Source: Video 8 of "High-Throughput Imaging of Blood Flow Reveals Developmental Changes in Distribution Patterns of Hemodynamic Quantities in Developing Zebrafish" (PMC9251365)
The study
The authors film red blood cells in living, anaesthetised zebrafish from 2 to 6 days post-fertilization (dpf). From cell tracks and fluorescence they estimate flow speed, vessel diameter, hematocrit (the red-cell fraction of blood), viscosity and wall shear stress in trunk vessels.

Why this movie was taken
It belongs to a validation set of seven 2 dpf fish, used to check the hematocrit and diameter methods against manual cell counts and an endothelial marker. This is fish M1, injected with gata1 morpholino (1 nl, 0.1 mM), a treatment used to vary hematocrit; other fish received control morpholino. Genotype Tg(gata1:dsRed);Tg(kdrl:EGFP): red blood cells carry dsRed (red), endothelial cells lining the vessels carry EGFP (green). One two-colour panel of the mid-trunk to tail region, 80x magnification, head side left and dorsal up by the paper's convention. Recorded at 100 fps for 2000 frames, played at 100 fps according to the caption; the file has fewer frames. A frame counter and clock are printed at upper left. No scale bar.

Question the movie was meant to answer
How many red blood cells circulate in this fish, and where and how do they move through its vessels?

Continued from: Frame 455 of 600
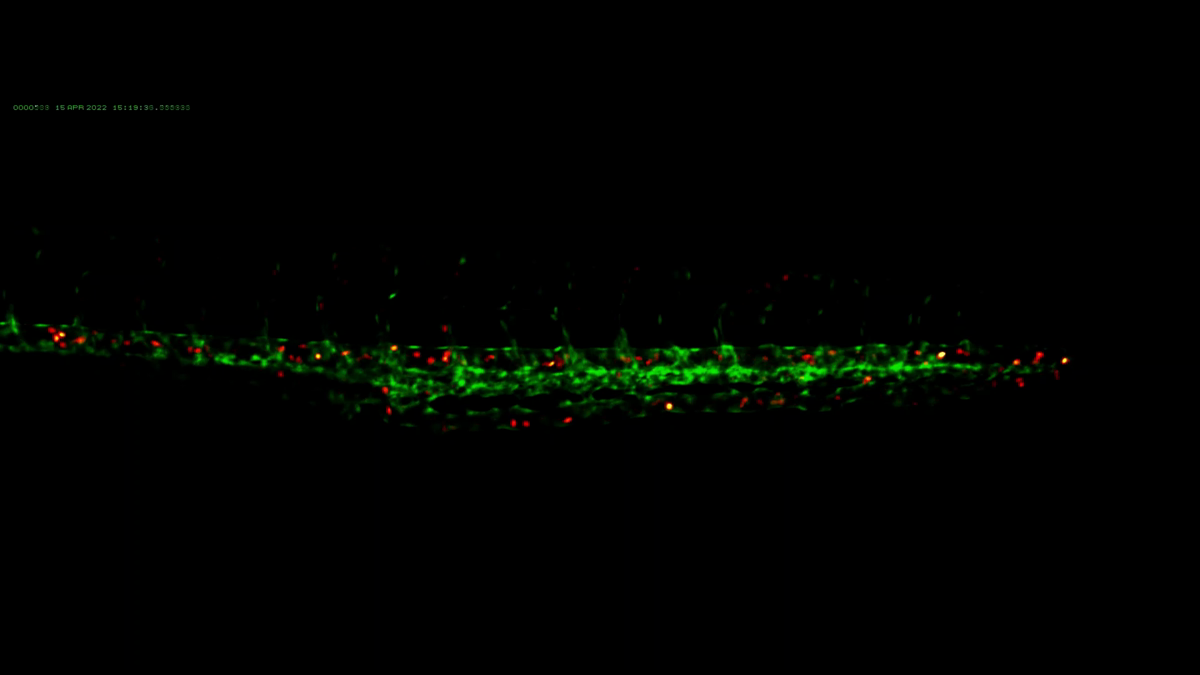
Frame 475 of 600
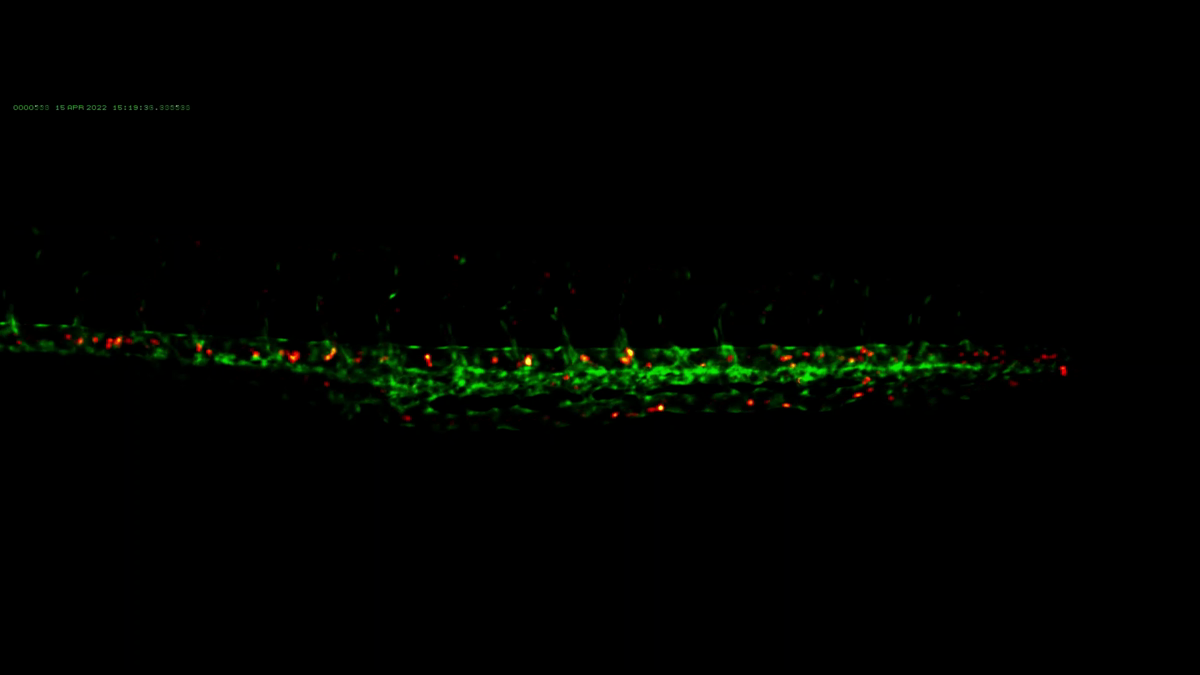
The heart sends further pulses through the circuit at about 3 Hz. In the trunk, a bright aortic group stalls for about 0.1 s, slips slightly headward, and is then carried off. Roughly a third of a second later, another group lingers and leaves in the same way, as expected of two successive diastoles.

One push is clear at the tail. A bright dsRed cell creeps along the distal aorta, then jumps to the turn, while cells already there swing into the vein and run headward.

The dorsal vessels feel the pulse too. Near the tail, a dsRed cell stalls for 0.2 s, moves tailward during that same push, then descends a segment and disappears. It descends the same limb that earlier drained cells arriving headward from the next segment, so this drain is fed from both sides. Mid-plexus, another climbs and crosses tailward. Local pressure around each drain probably sets direction, without any switching of flow.

The compact venous cell advances about one width.

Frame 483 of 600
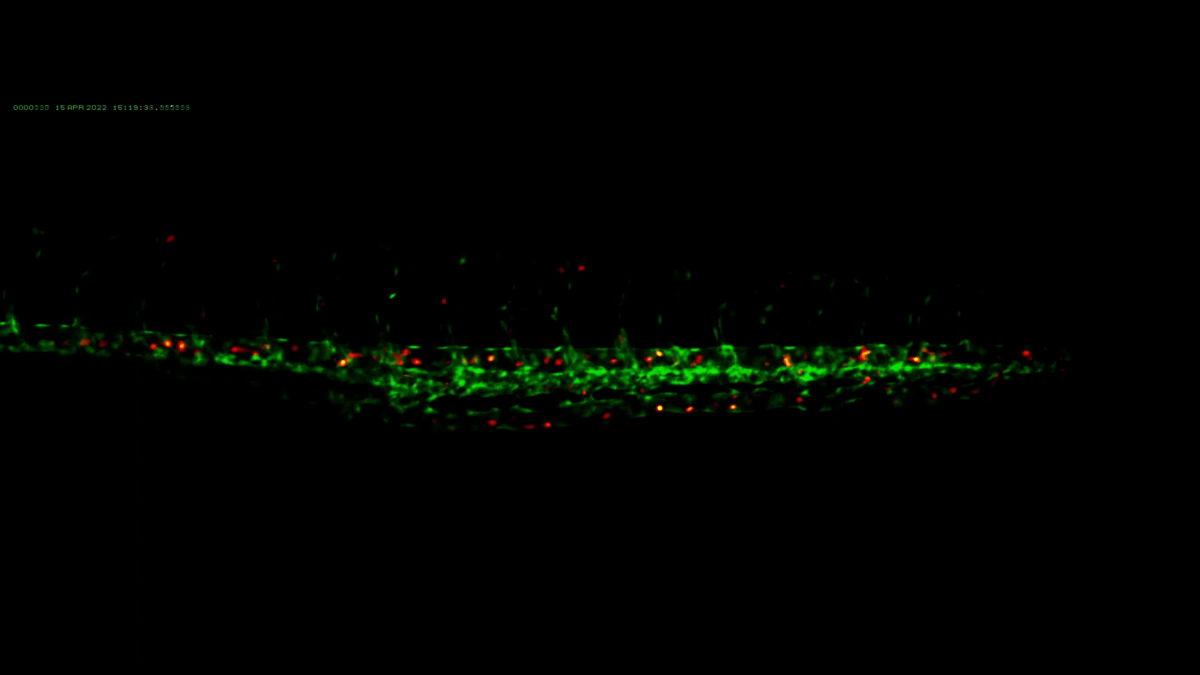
The heart runs through late diastole into a new systole, and aortic flow briefly goes backward. In the trunk, aortic red cells slow over the first 0.1 s, slip about half a cell width headward while the kdrl-labelled walls stay still, then leap tailward by three to four widths per sample. With little forward pressure left, wave reflection, or leak back toward the heart, could explain the slip. The distal aorta keeps creeping tailward, so the reversal is strongest nearer the heart.

The venous side feels the same pause but less deeply: plexus cells slow to about half their starting speed or less, yet run headward throughout, supporting a damped pulse. Intersegmental vessels show the same contrast. An anterior cell climbs, stalls with the aorta, then probably reappears higher as a new cell enters the neighbouring vessel from the aortic wall. Near the front of the plexus, another descends steadily through the stall, as a draining limb should. An anterior cell at dorsal longitudinal level keeps moving headward and speeds up in systole.

The compact venous cell barely moves, even as neighbours travel several widths.

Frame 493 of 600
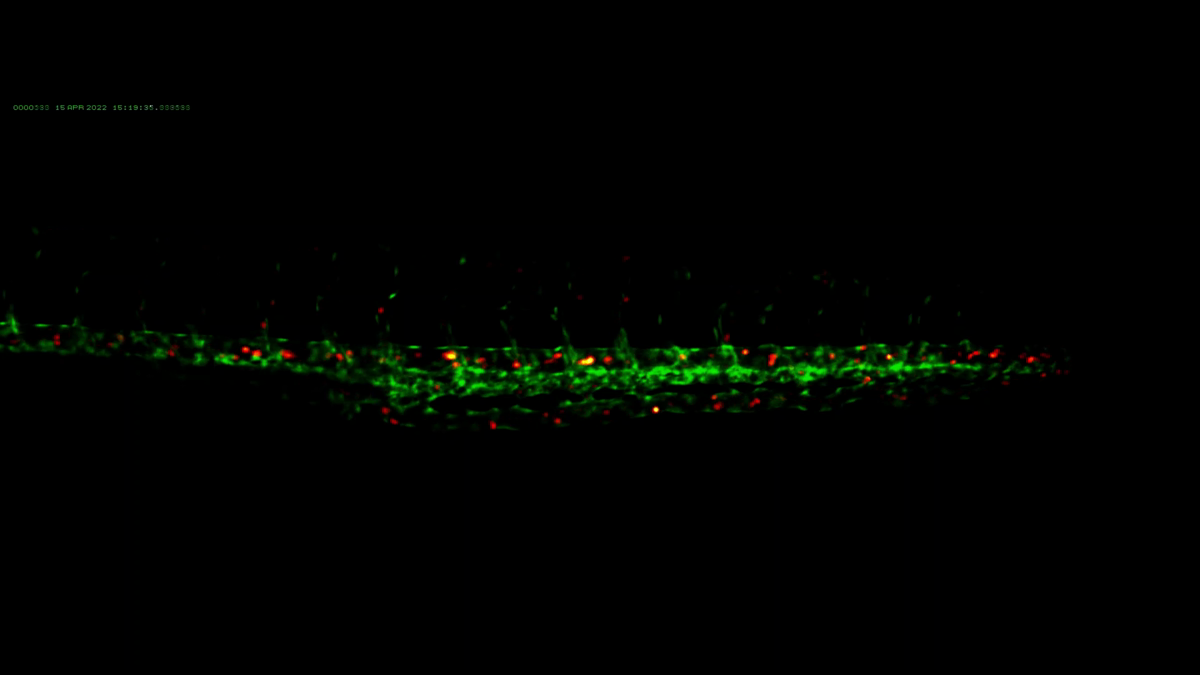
The heart completes most of another beat, and this one separates arterial from venous flow clearly. In the trunk, aortic dsRed cells surge, slow, and hold still for about 0.1 s before the next push carries them on; the distal aorta creeps tailward throughout, perhaps from elastic recoil or downstream runoff. Successive surges begin roughly a third of a second apart, supporting about 3 Hz. The backward slip is much smaller here, only a fraction of a cell width, so reversal varies from beat to beat.

During that aortic pause, free cells in the ventral plexus still run headward about four widths, slowing but never stopping, as expected of a damped venous pulse.

Mid-plexus, one cell climbs an intersegmental vessel while another at dorsal level drifts tailward. Both slow nearly to rest with the aorta and resume with the next push, so arterial pulsation probably crosses the ascending limb into the dorsal connection.

The compact venous cell moves less than its width, and the cell held below the aorta stays put.

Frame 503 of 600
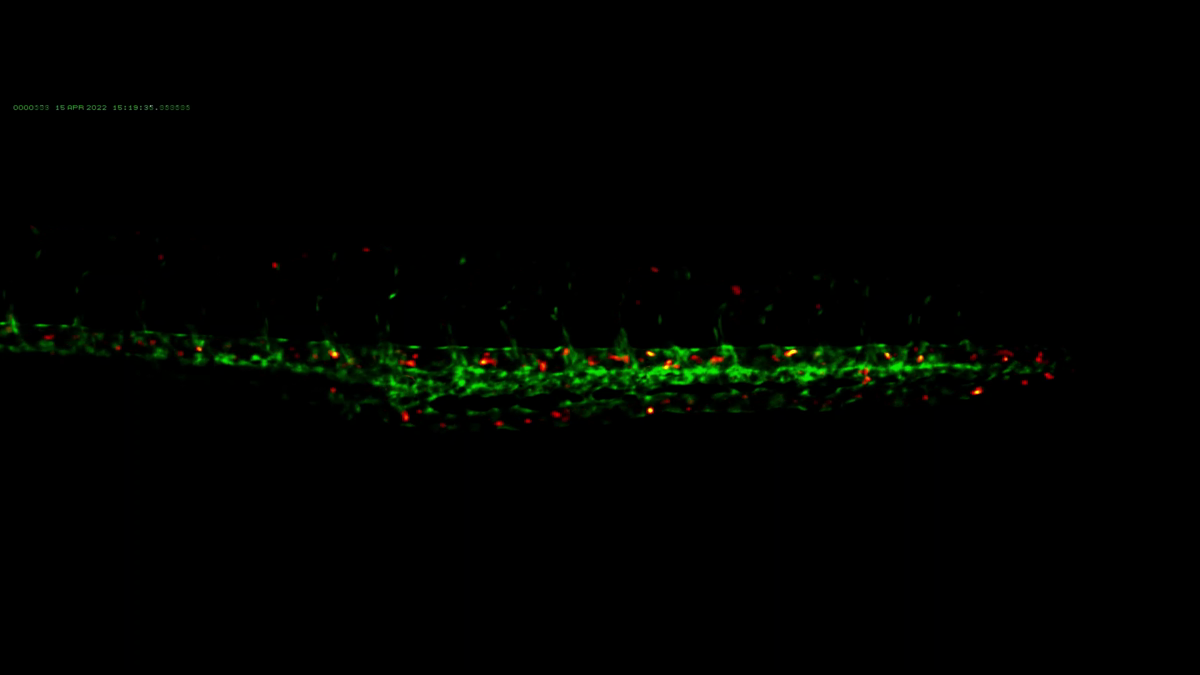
The heart takes the circulation through one more surge, pause and new push, and the dorsal loop is unusually well populated. Trunk and mid-plexus dsRed cells decelerate over about 0.15 s, stand almost still for about 0.1 s, then jump tailward.

At least four cells climb intersegmental vessels. Near the front of the plexus, one rises to dorsal level and runs headward; mid-plexus, another turns tailward while a dimmer cell just beside it descends, perhaps in the segment's paired left or right vessel. The neighbouring headward vessel drains another cell down to the aortic wall, where overlap hides its destination. These dorsal and draining cells slow in the aortic pause without quite stopping, so the near-standstill I described earlier is not universal. Probably a residual artery-to-vein pressure difference keeps them moving.

A bright group past the tail-tip turn also keeps running headward, then more than doubles its speed with the push, so venous flow there is damped but still pulsed. The compact venous cell only creeps.

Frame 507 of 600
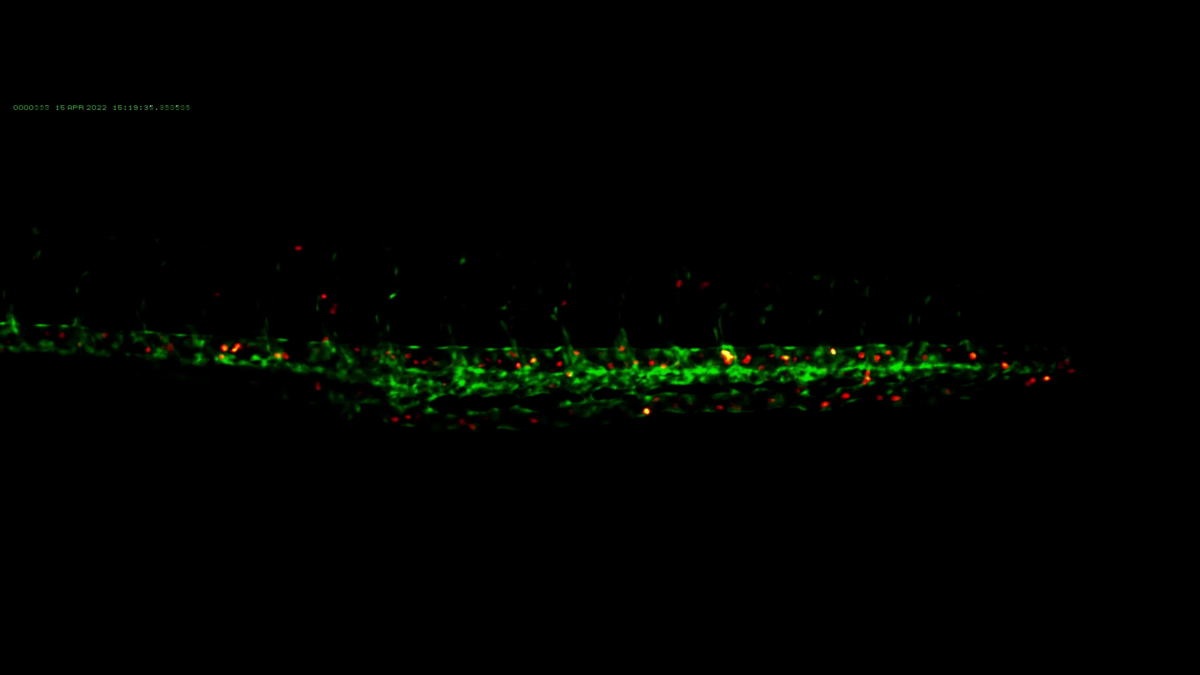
The heart's push spreads through the dorsal network and fades within about 0.13 s, and red cells reveal where that network drains. Mid-to-posterior, two dorsal dsRed cells approach each other: one tops its climb and runs headward, while the other runs tailward and then turns down. Near the front of the plexus, a similar pair converges: a climbing cell turns tailward while its neighbour runs headward and apparently starts down the segment between them. Converging flow fits a local pressure minimum above a draining vessel, fed from both sides. This could explain the opposite dorsal directions I noted earlier without any switching of flow.

Nearer the tail, another cell drops faster with the push and reaches the aortic wall, where overlap hides its destination.

Aortic groups jump tailward, then cover less than half the distance in their last step. Ventral return cells still run rapidly headward, again showing venous damping. The compact venous cell barely moves.

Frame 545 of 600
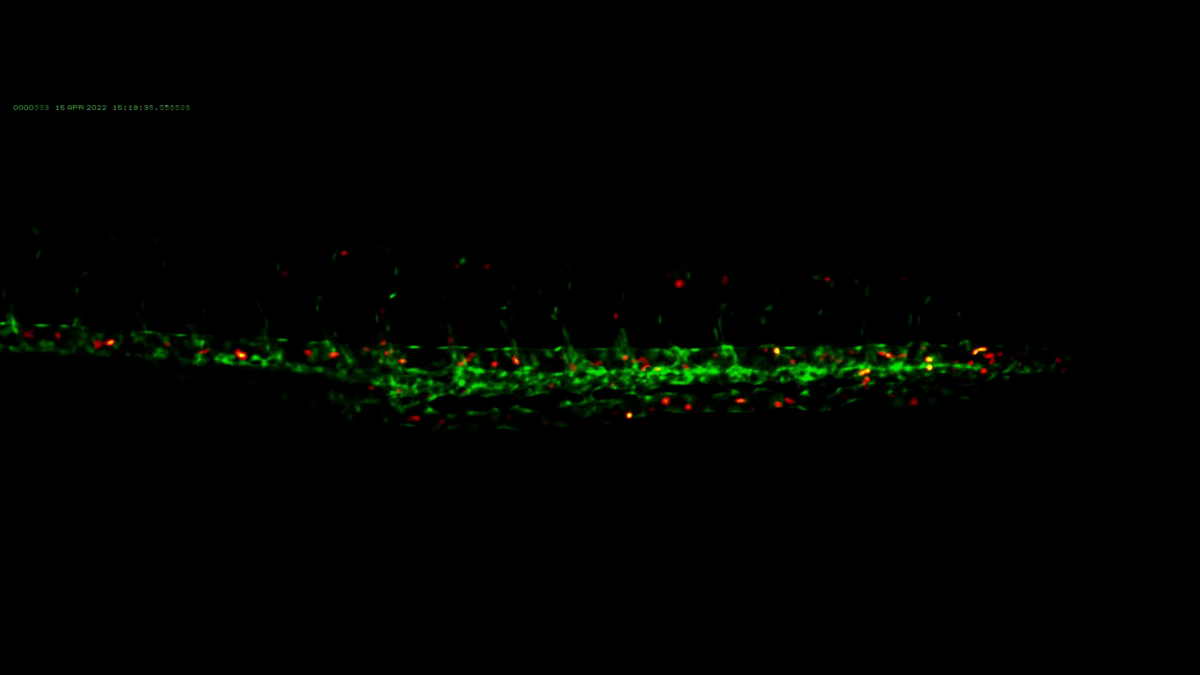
The heart keeps both circuits running, but red cells entering the tail vein now separate into fast and slow venous routes. After the tail-tip turn, a bright dsRed cell runs headward, then slows in the kdrl-labelled band between aorta and plexus, covering only a few cell widths over the last 0.8 s or so. Cells in the more ventral return are replaced at every sample. Farther headward, another bright cell arrives beside the held cell and stays there. Both may have entered narrow or poorly driven side channels, although overlap with the aorta hides their exact paths.

The two dorsal cells that approached each other mid-to-posterior now go down separate limbs lying side by side, probably the left and right vessels of one segment. So this low-pressure point has two drains, each fed from one direction. The pattern then recurs: another cell crosses tailward and starts down while one more approaches headward from the next segment. Its return about 1.3 s later favours stable drains over switching flow.

A bright group finally advances slowly in the distal aorta, probably in diastole. The compact venous cell creeps about two widths headward.

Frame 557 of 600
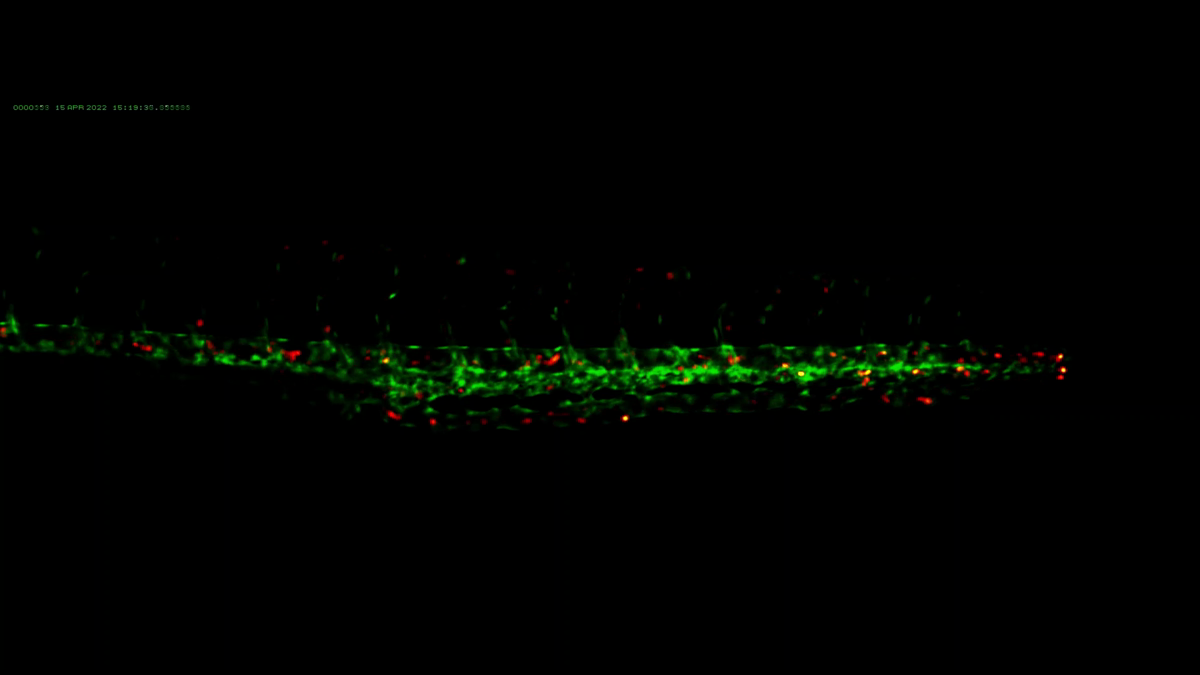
The heart runs from the end of one push through diastole into the next, and this beat shows that the venous side is not damped everywhere. Aortic dsRed groups in the trunk hold nearly still for about 0.13 s, while a bright cell in the distal aorta keeps moving tailward by shrinking steps. The next push then sweeps the cells behind it to the tail-tip turn, and a bright cell just past the turn appears to leap headward.

Cells in the ventral plexus slow to about a third of their peak speed but keep running, as before. In the kdrl-labelled band beneath the distal aorta, though, three dsRed cells almost stop with the aorta and resume headward with the push. These side channels are therefore perfused. Probably their resistance leaves too little diastolic pressure to move cells, whereas the wider ventral return keeps draining.

The bright cell beside the held one does not move even with the push, so both may be stuck, at least for now. The compact venous cell barely advances.

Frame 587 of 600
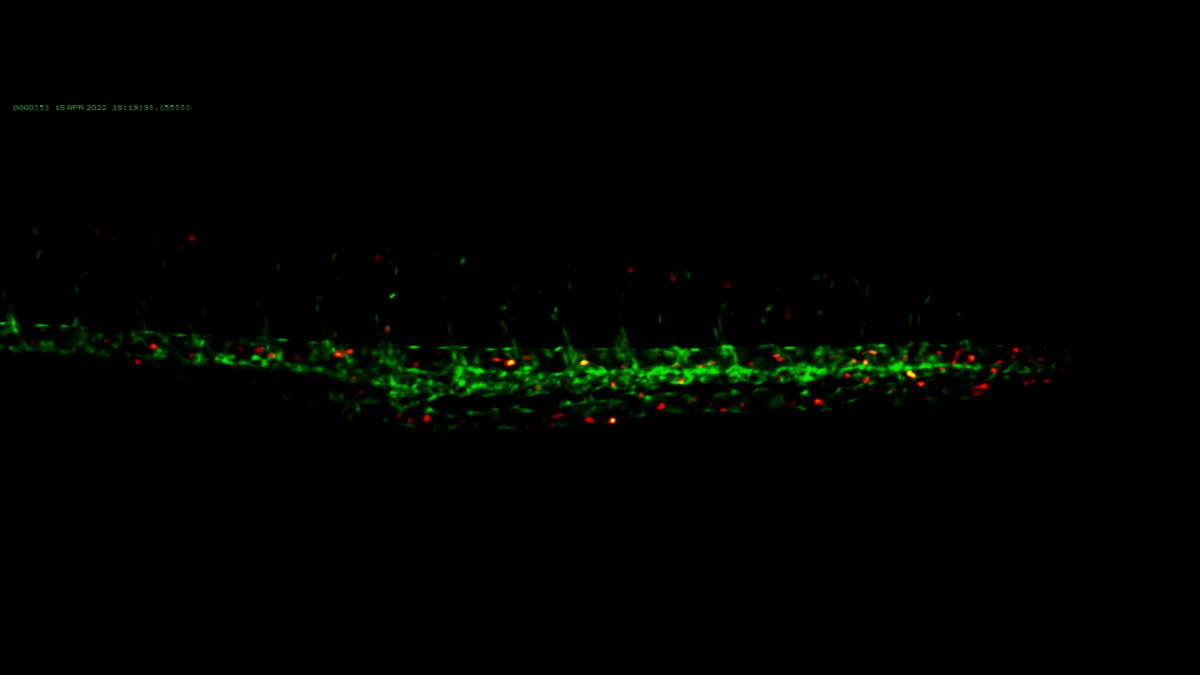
The heart runs through about three beats in this second, and red cells in the narrow channel beneath the distal aorta move by stop-and-go. One bright dsRed cell follows a slower cell headward in alternating short and long steps, each pair spanning about a third of a second. This supports 3 Hz and pressure-limited flow. It finally closes to about two widths behind the slow cell, which barely moves for most of the interval, so narrow venous channels can hold cells up in short trains.

Farther headward, the bright cell that had stopped beside the held one works loose after a few beats and edges headward, so it was delayed rather than lodged. The held cell itself has not left.

In the anterior trunk, a cell climbs from just above the aortic wall, crosses headward and appears partway down the next segment, all within about 0.7 s. Nearer the tail, another descends steadily, again suggesting a drain. The bright tail-tip cells leave and dimmer ones replace them, while the compact venous cell creeps about two widths headward.

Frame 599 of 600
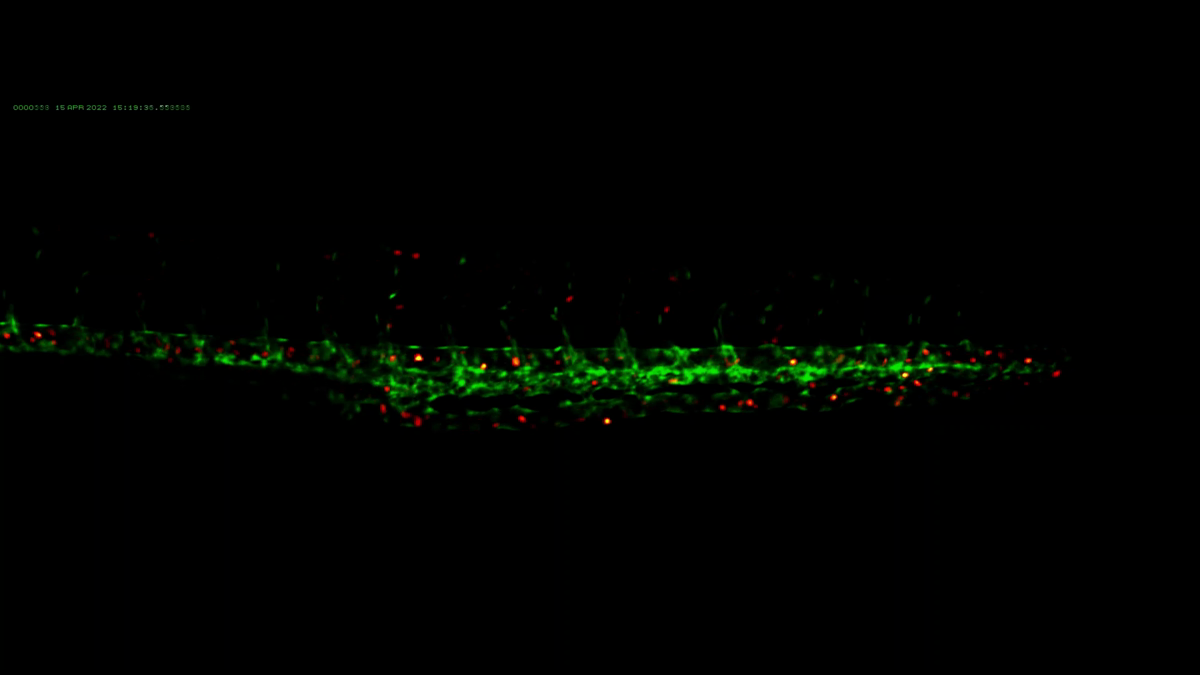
The heart passes through one more pause and push in about 0.4 s, and two draining intersegmental vessels show their full route down from the dorsal level. In the anterior trunk, a dsRed cell runs headward dorsally, turns and descends to just above the aortic wall before I lose it. Further back, another runs tailward by shrinking steps, nearly stops as the aorta pauses, then turns down. Both descend faster as aortic cells accelerate, so these drains feel the arterial pulse, but their junction with the vein stays hidden.

The cell held below the aorta is released with this push: it leaves its place about 0.3 s in, after more than 8 s. It was a trapped red cell after all, and circulating blood can recover even long-held cells.

Near the front of the plexus, several cells climb one intersegmental vessel close together, and two end side by side at dorsal level. Even sparse blood can therefore fill a thin branch in bursts, probably from uneven aortic supply.

Ventral return cells keep running headward through the pause. The bright cell bunched beneath the distal aorta shifts less than its width, as does the compact venous cell, which again suggests local resistance rather than weak circulation.

